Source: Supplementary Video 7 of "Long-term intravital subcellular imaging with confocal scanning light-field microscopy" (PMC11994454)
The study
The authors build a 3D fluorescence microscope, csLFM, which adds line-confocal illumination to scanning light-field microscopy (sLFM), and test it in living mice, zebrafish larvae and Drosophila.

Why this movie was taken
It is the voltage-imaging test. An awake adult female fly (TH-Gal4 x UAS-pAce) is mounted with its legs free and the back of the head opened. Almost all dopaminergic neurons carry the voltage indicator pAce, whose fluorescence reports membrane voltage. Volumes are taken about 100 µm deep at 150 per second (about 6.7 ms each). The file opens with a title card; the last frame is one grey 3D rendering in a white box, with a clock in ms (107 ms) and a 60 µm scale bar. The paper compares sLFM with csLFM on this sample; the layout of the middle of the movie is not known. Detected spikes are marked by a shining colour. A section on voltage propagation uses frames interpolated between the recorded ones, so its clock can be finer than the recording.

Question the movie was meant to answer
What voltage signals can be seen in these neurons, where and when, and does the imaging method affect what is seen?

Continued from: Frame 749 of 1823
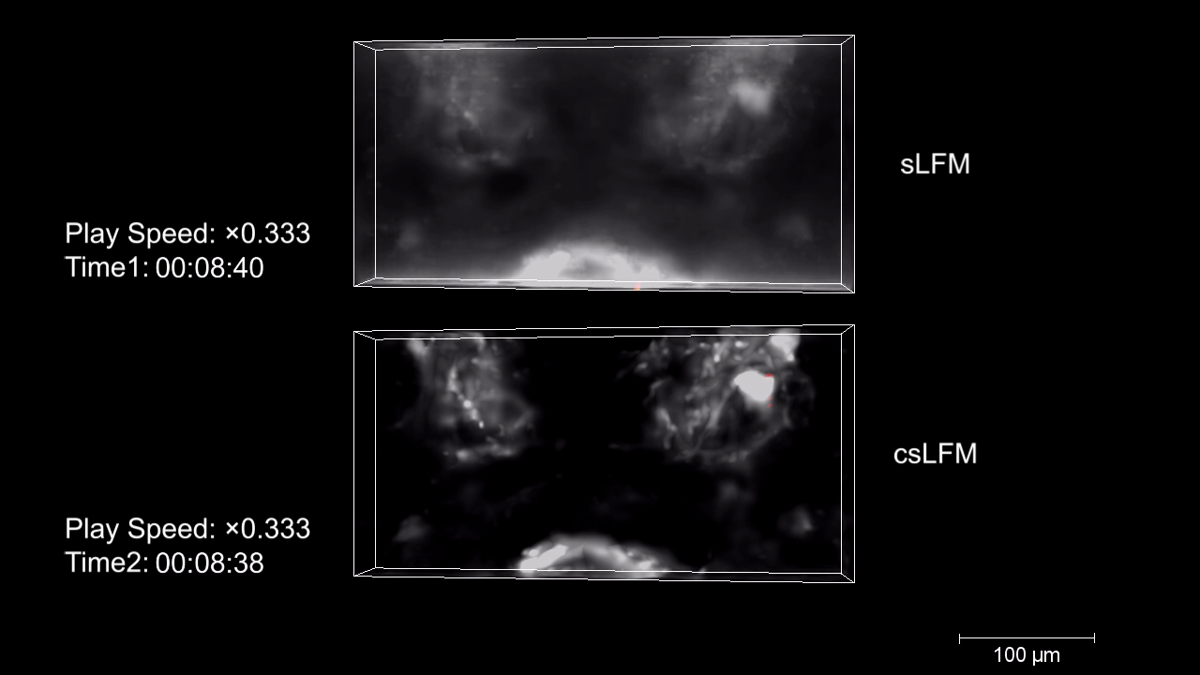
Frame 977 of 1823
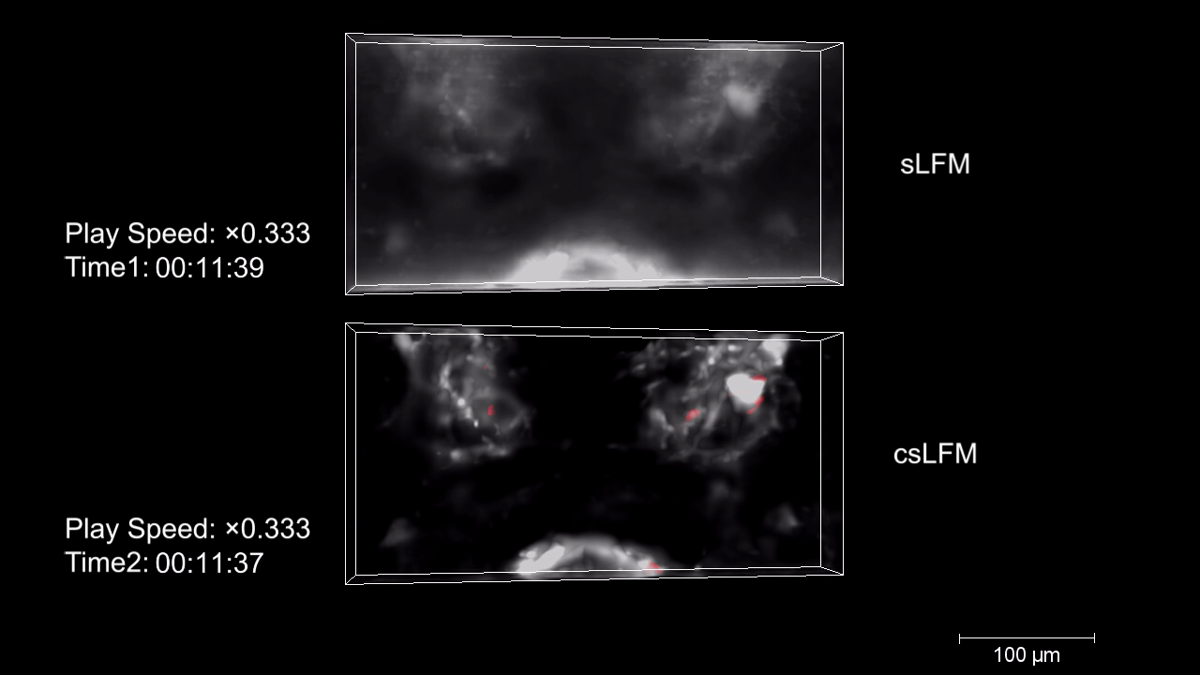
The dopaminergic network is busiest at the compact mass, which is marked in about twelve bouts in 3 s, with other members joining some of them. In csLFM these start near clock 8:41, 9:00, 9:10, 9:25, 9:41, 9:50, 10:09, 10:15, 10:31, 10:50, 11:18 and 11:31. Patches across the midline accompany several, most clearly at 9:13 and 9:41. At 10:09 the upper beaded strand and nearby patches are marked with part of the mass and the strand-side end of the arch, while the branching neurites beside the mass stay nearly unmarked, so the two sides do not simply mirror each other. At 10:44 to 10:47 the arch is marked with the mass clear, and the mass fills only at 10:50.

A drive reaching the mass several times per second probably combines with less frequent input to the other territories. Repetitive movement, for instance from feeding or circulation, could also brighten so bright a structure rhythmically, though it should not choose the arch alone.

The mass's upper outer edge is marked by itself at 9:38, about 50 ms before the whole mass fills, so this site may cross detection threshold first. It is also marked alone at 11:06.

sLFM shows its strongest mark so far, over the mass at its 9:02, while the csLFM mass at 9:00 has mainly marked rims. Near 10:09 sLFM is unmarked. The two views again do not match event for event.

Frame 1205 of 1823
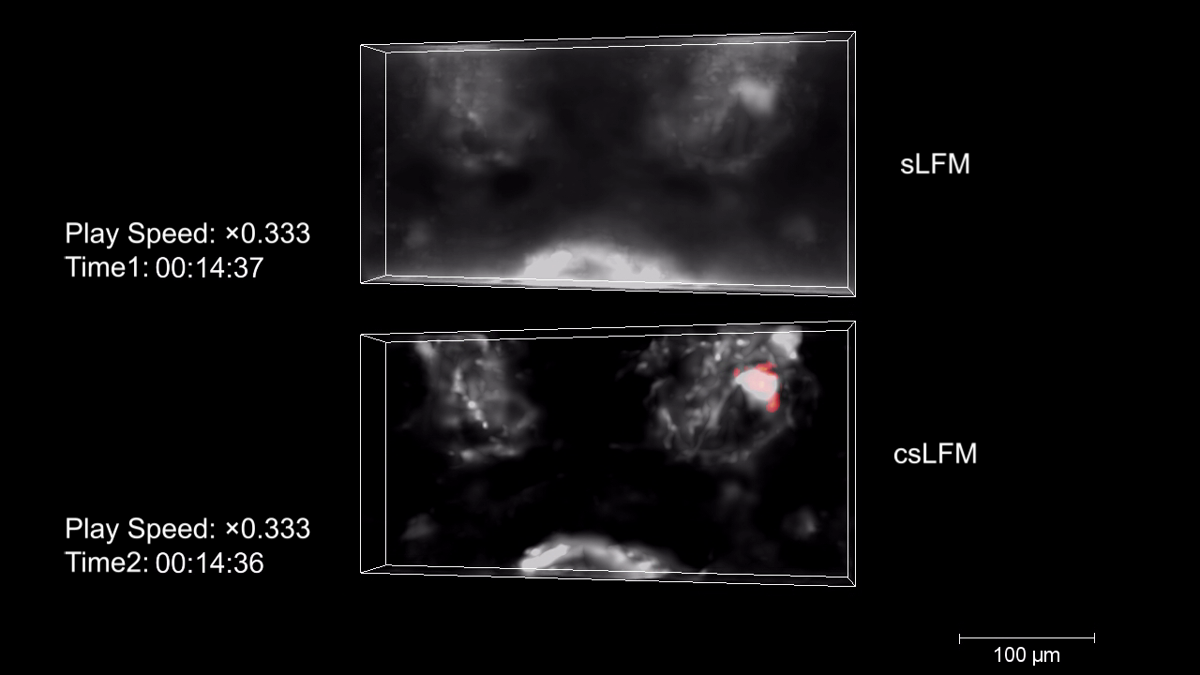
The dopaminergic network keeps firing in bouts at the compact mass, and the arch and opposite territory still join in. In csLFM the mass fills at clock 11:46 together with patches across the midline. The marks then shift to the arch, which is partly marked at 11:50 and most extensively at 11:53, when the mass is clear. Further mass bouts come near 12:02, 12:18, 12:27, 12:43, 13:08, 13:24, 13:58, 14:17 and 14:36. Patches across the midline join at 12:30, 13:24 along the upper beaded strand, 13:43 and 14:17; at 14:20 the mass, a spot on the branching neurites and a little of the arch are marked together.

The mass therefore probably receives frequent drive of its own and also takes part in wider events. Interior filling with nothing elsewhere, as at 12:27, makes whole-brain movement unlikely, though local motion remains possible.

sLFM marks the mass clearly at 13:06. csLFM shows only an edge speck at 13:05 and fills about 50 ms later, at 13:08. Like most strong sLFM marks so far, this one falls when the csLFM mass is not filled. The two modes light the sample differently, wide-field against a scanned line, so they were probably recorded separately. My earlier readings of sLFM silence as missed spikes are weakened; its much lower event count still suggests poorer detection.

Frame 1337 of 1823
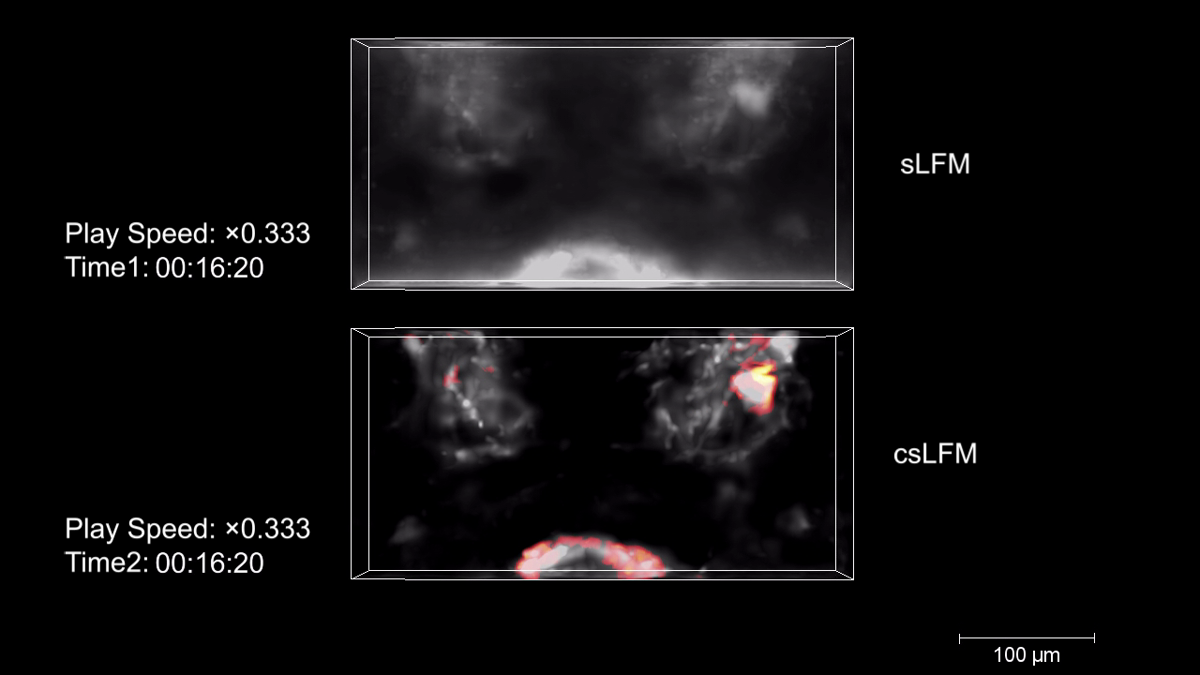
The dopaminergic network alternates between bouts at the compact mass and wider episodes that include the opposite territory and arch. In csLFM the mass fills strongly at clock 14:42 and again at 14:58, each time with the upper beaded strand and nearby patches across the midline. At 15:14 to 15:17 the arch and neurites above the mass are marked while the mass's interior is nearly clear. The mass fills alone at 15:42. Only specks follow from about 15:51 to 16:10, one of the longest lulls, before the mass and opposite territory return at 16:13. At 16:20 the arch is marked along almost its whole length with the mass, neurites above it and the upper beaded strand.

Across the recording the mass has filled about three times per second, at irregular intervals of roughly 0.1 to 0.6 s. Single dopaminergic neurons of one mushroom-body type spike spontaneously about 6 to 10 times per second elsewhere (PMC5830414), so bouts may be short bursts or moments when several cells fire together. Rhythmic brain movement could also contribute, especially where marks trace the rims of mass and arch.

sLFM has a small mass mark at 14:43 during a csLFM bout and an edge speck at 15:05 near a csLFM edge mark, but is unmarked at the shared clock of 16:20, and its spot at 14:53 is unmatched. Such agreement is no better than chance over the whole recording, which fits separate recordings. No spread is resolved.

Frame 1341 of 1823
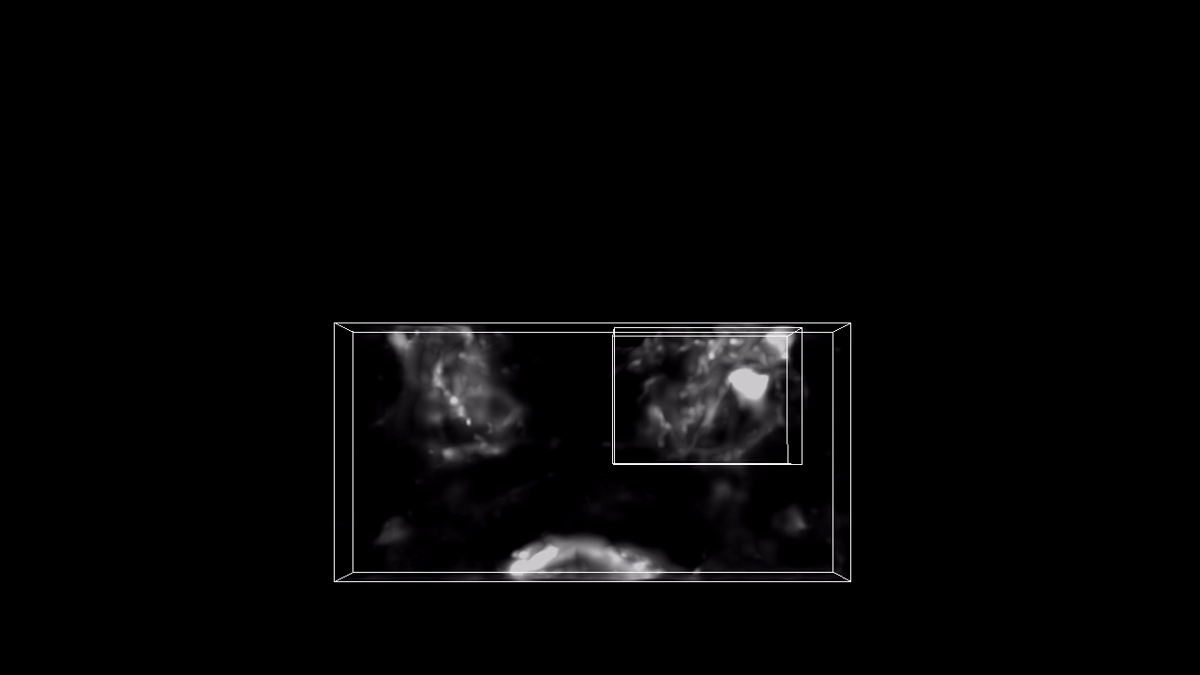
The dopaminergic network's electrical state cannot be read here. The clock and all spike marks have gone, so their disappearance is a change of display and not neurons falling silent. What remains is the csLFM anatomy, slightly turned, with a box around the lateral territory that holds the compact mass, its outer-corner neighbour and the branching neurites.

That region suits a test of spread, because a thin, fairly straight process runs from near the mass's midline-side edge toward the branching neurites. It may be a neurite bundle linking the two, which would make the mass a cell cluster or dense arbor, but overlap in depth could also make them appear joined.

The box spans roughly 130 µm. If spikes travel at a few tenths of a metre per second, typical of thin unmyelinated axons, one would cross it in under a millisecond, well within one 6.7 ms volume. Any slower sequence seen next would more likely reflect synaptic relay, staggered firing or slow depolarization, and interpolated frames cannot add real timing.

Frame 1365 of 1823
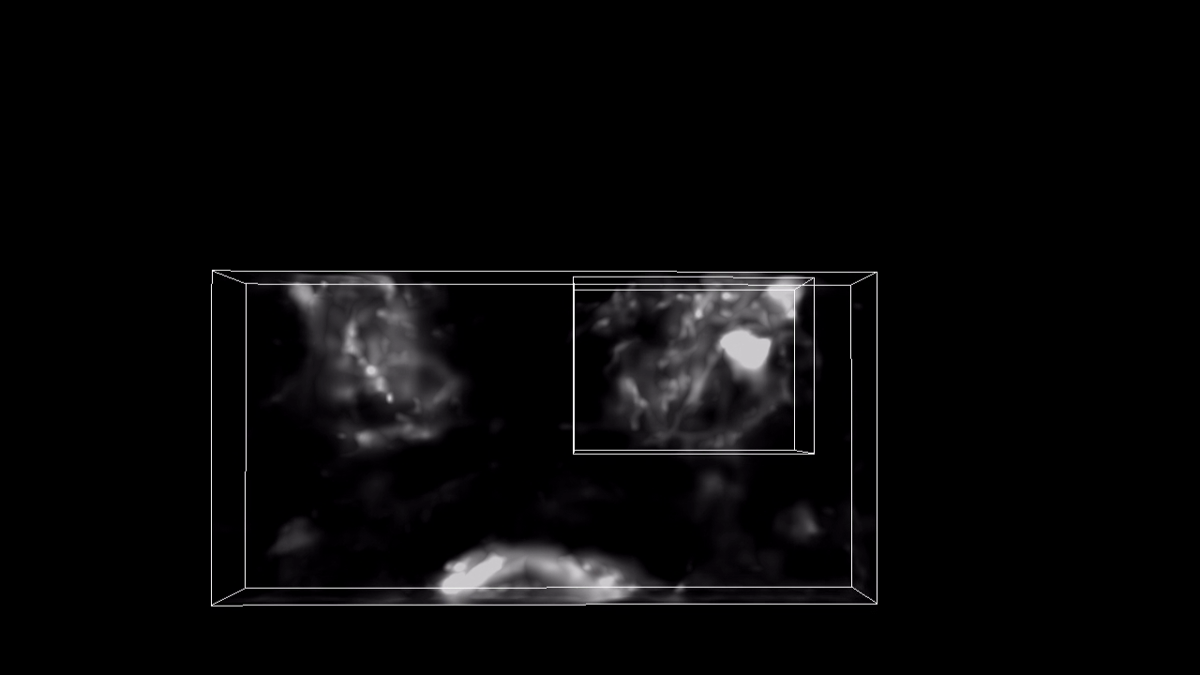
The dopaminergic network shows no electrical change here: without a clock or spike marks, the still csLFM anatomy is only enlarged and turned slightly toward the boxed territory, so the growing structures are not growing or brightening cells.

The closer view does sharpen the possible wiring. The thin, straight process keeps meeting the midline-side edge of the compact mass as the view turns, and runs down toward the branching neurites. This slightly favours a real connection, although so small a turn would hardly separate structures at different depths. A fainter curved process follows the lower, outer border of the territory, and between the two lies a region with little pAce signal. That region is probably tissue with few dopaminergic membranes, such as other neurons or glia, and not silent dopaminergic cells, since pAce-bearing membrane should show some resting fluorescence.

If the mass and neurites are joined, the straight process is the likeliest route for voltage to travel between them, but no travel is shown yet.

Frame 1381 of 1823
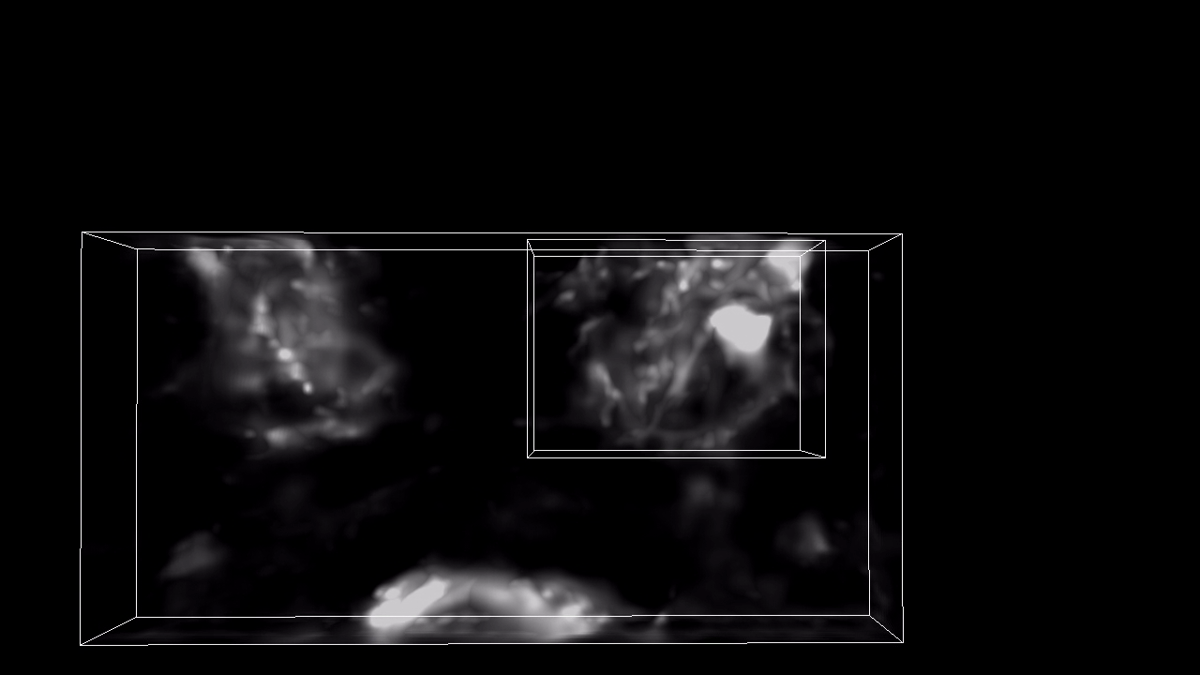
The dopaminergic network again shows no electrical change: the still anatomy is only enlarged toward the boxed territory, with no clock or spike marks, so neither firing nor silence can be inferred.

The closer view adds one possible feature of the wiring. The straight process from the midline-side edge of the compact mass and a thinner one from the branching neurites appear to converge in a V near the lower border of the territory. They may meet at a branch point, or enter a shared tract where neurites from different cells run side by side. The distinction matters for voltage: a spike can pass through a branch point into both arms, whereas neighbouring neurites in a tract would need synaptic or electrical coupling, or shared input, to fire together. Overlap in depth could also produce the V, since the view has barely turned, so the route between mass and neurites remains a guess.

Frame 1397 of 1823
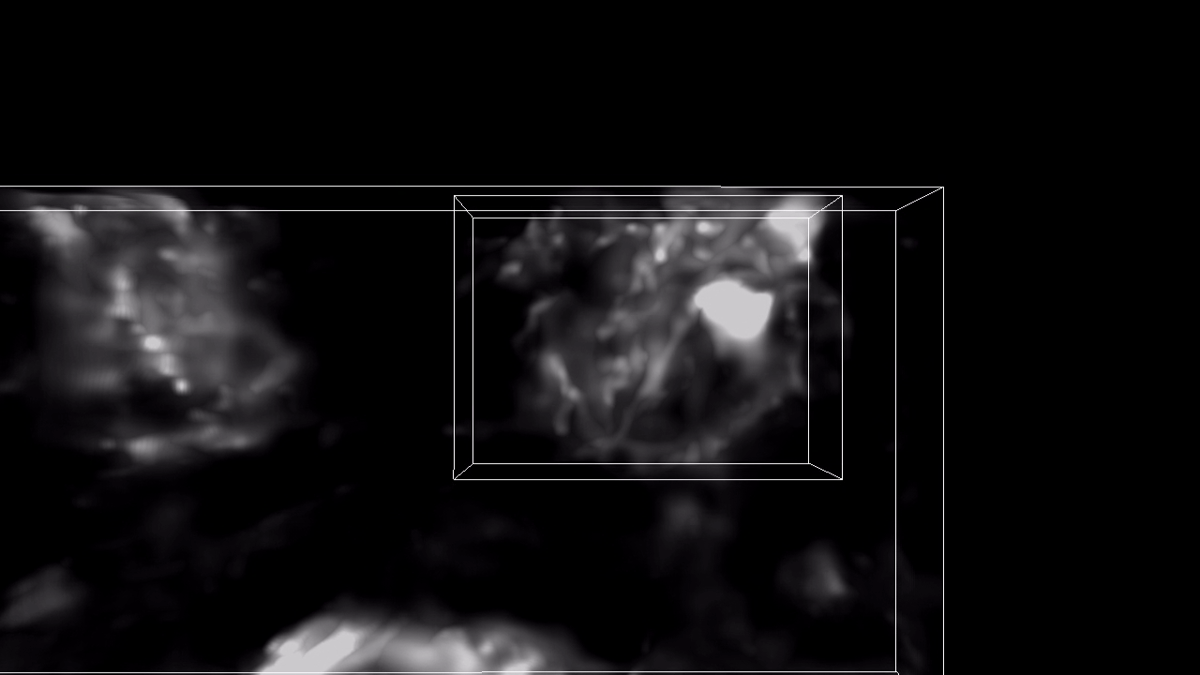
The dopaminergic network shows no electrical change: the same still anatomy is only enlarged toward the boxed territory, and without a clock or spike marks neither firing nor silence can be inferred.

The V below the compact mass survives the closer view, but the view has hardly turned, so a shared route for the mass and branching neurites remains a guess. The mass narrows at its midline-side corner, about where the straight process meets it. In other work, fly cell-body clusters gather their primary neurites into a bundle in this way, which slightly favours a cluster with an exit tract over a dense arbor. The mass is displayed too bright to show individual somata, so the test is incomplete.

The box leaves out the arch and the beaded strand. Any sequence shown within it could therefore address spread inside one territory, but not the shared drive suggested by the bilateral episodes.

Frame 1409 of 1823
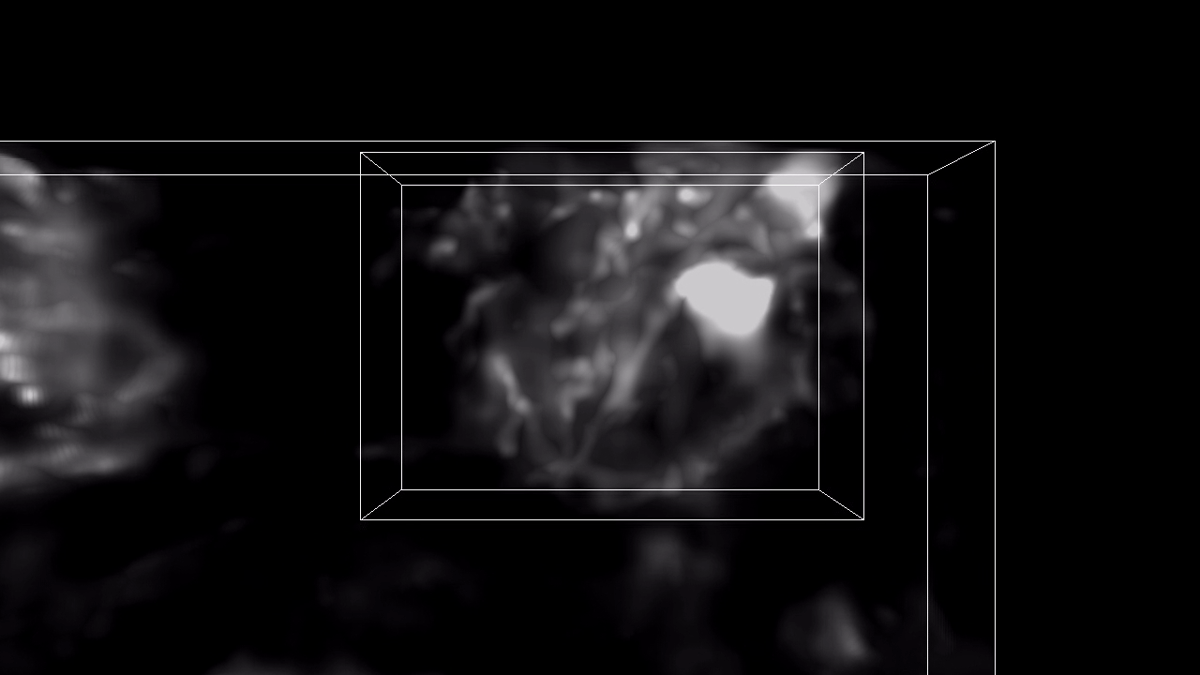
The dopaminergic network shows no electrical change: the still anatomy is only enlarged further toward the boxed territory, without a clock or spike marks, so neither firing nor silence can be inferred. The straight process still meets the midline-side corner of the compact mass and converges with the thinner one below, but the barely changed viewing angle adds no test of whether they join.

Before the beaded strand leaves view, its lower beads separate clearly. Taking the mass as about 25 µm wide, they are roughly 5 µm across and 8 to 9 µm apart. My earlier preference for varicosities now looks weaker: these are usually 1 to 2 µm in fly axons, whereas many fly somata are about 5 µm. A short row of cell bodies is therefore at least as likely, though blur could enlarge smaller swellings. If they are somata, marks there would probably report spikes weakened on their way from the neurite.

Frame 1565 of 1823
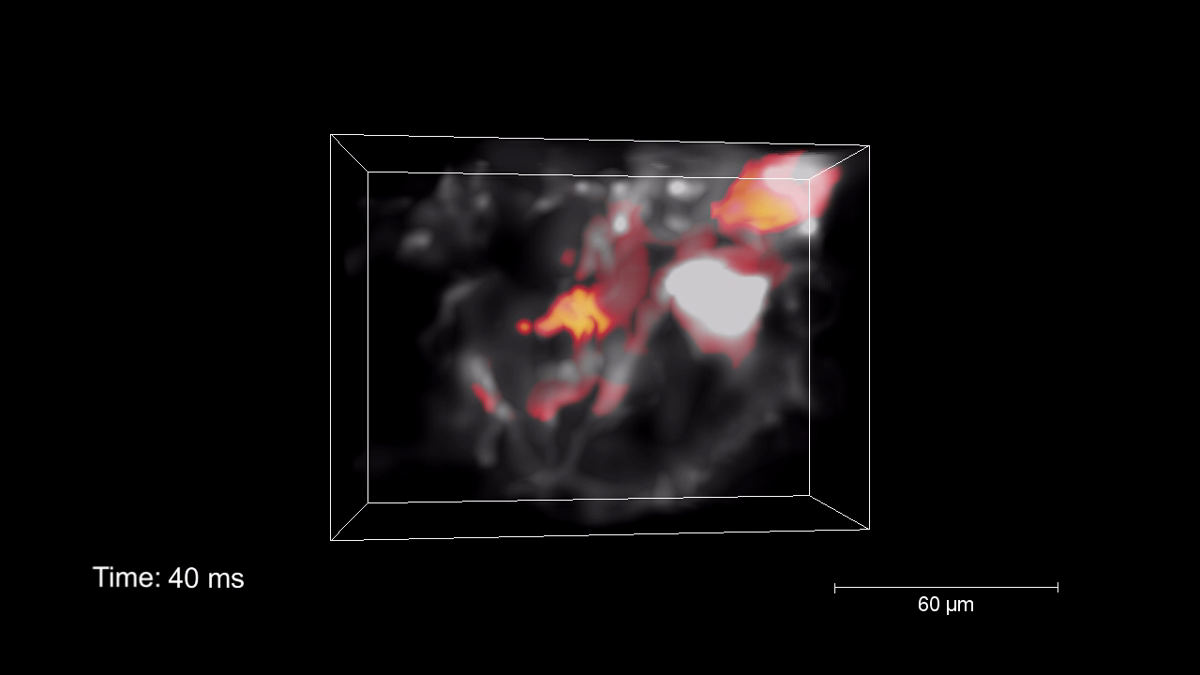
The dopaminergic network recruits one territory in steps, the first sequence seen at millisecond scale. After about 15 ms of silence, depolarization first appears at 17 ms on a small site among the branching neurites. That site enlarges and strengthens through 40 ms, while the outer-corner neighbour, about 60 µm away, joins from about 23 ms with unmarked tissue between them. From about 35 ms, neurites above and below, parts of the straight process and the rim of the compact mass are also marked.

Neurites to mass, roughly 30 µm in just under 20 ms, is about 1.6 mm/s, some hundredfold slower than a typical axonal spike. The sustained rise therefore more likely reflects a burst or slow depolarization, with other cells recruited by synapses or shared input. A shared rise crossing detection threshold earlier at some sites would look similar. The early jump to the corner argues against one continuous wave, and the straight process is not seen conducting. Neurites led the mass at 7:07 too, but followed it at 1:53, so this order is one of several.

The first two sites start only about one recorded volume apart, so their order is uncertain; neurites and mass are nearly three volumes apart. The mass's rim remains motion-prone.

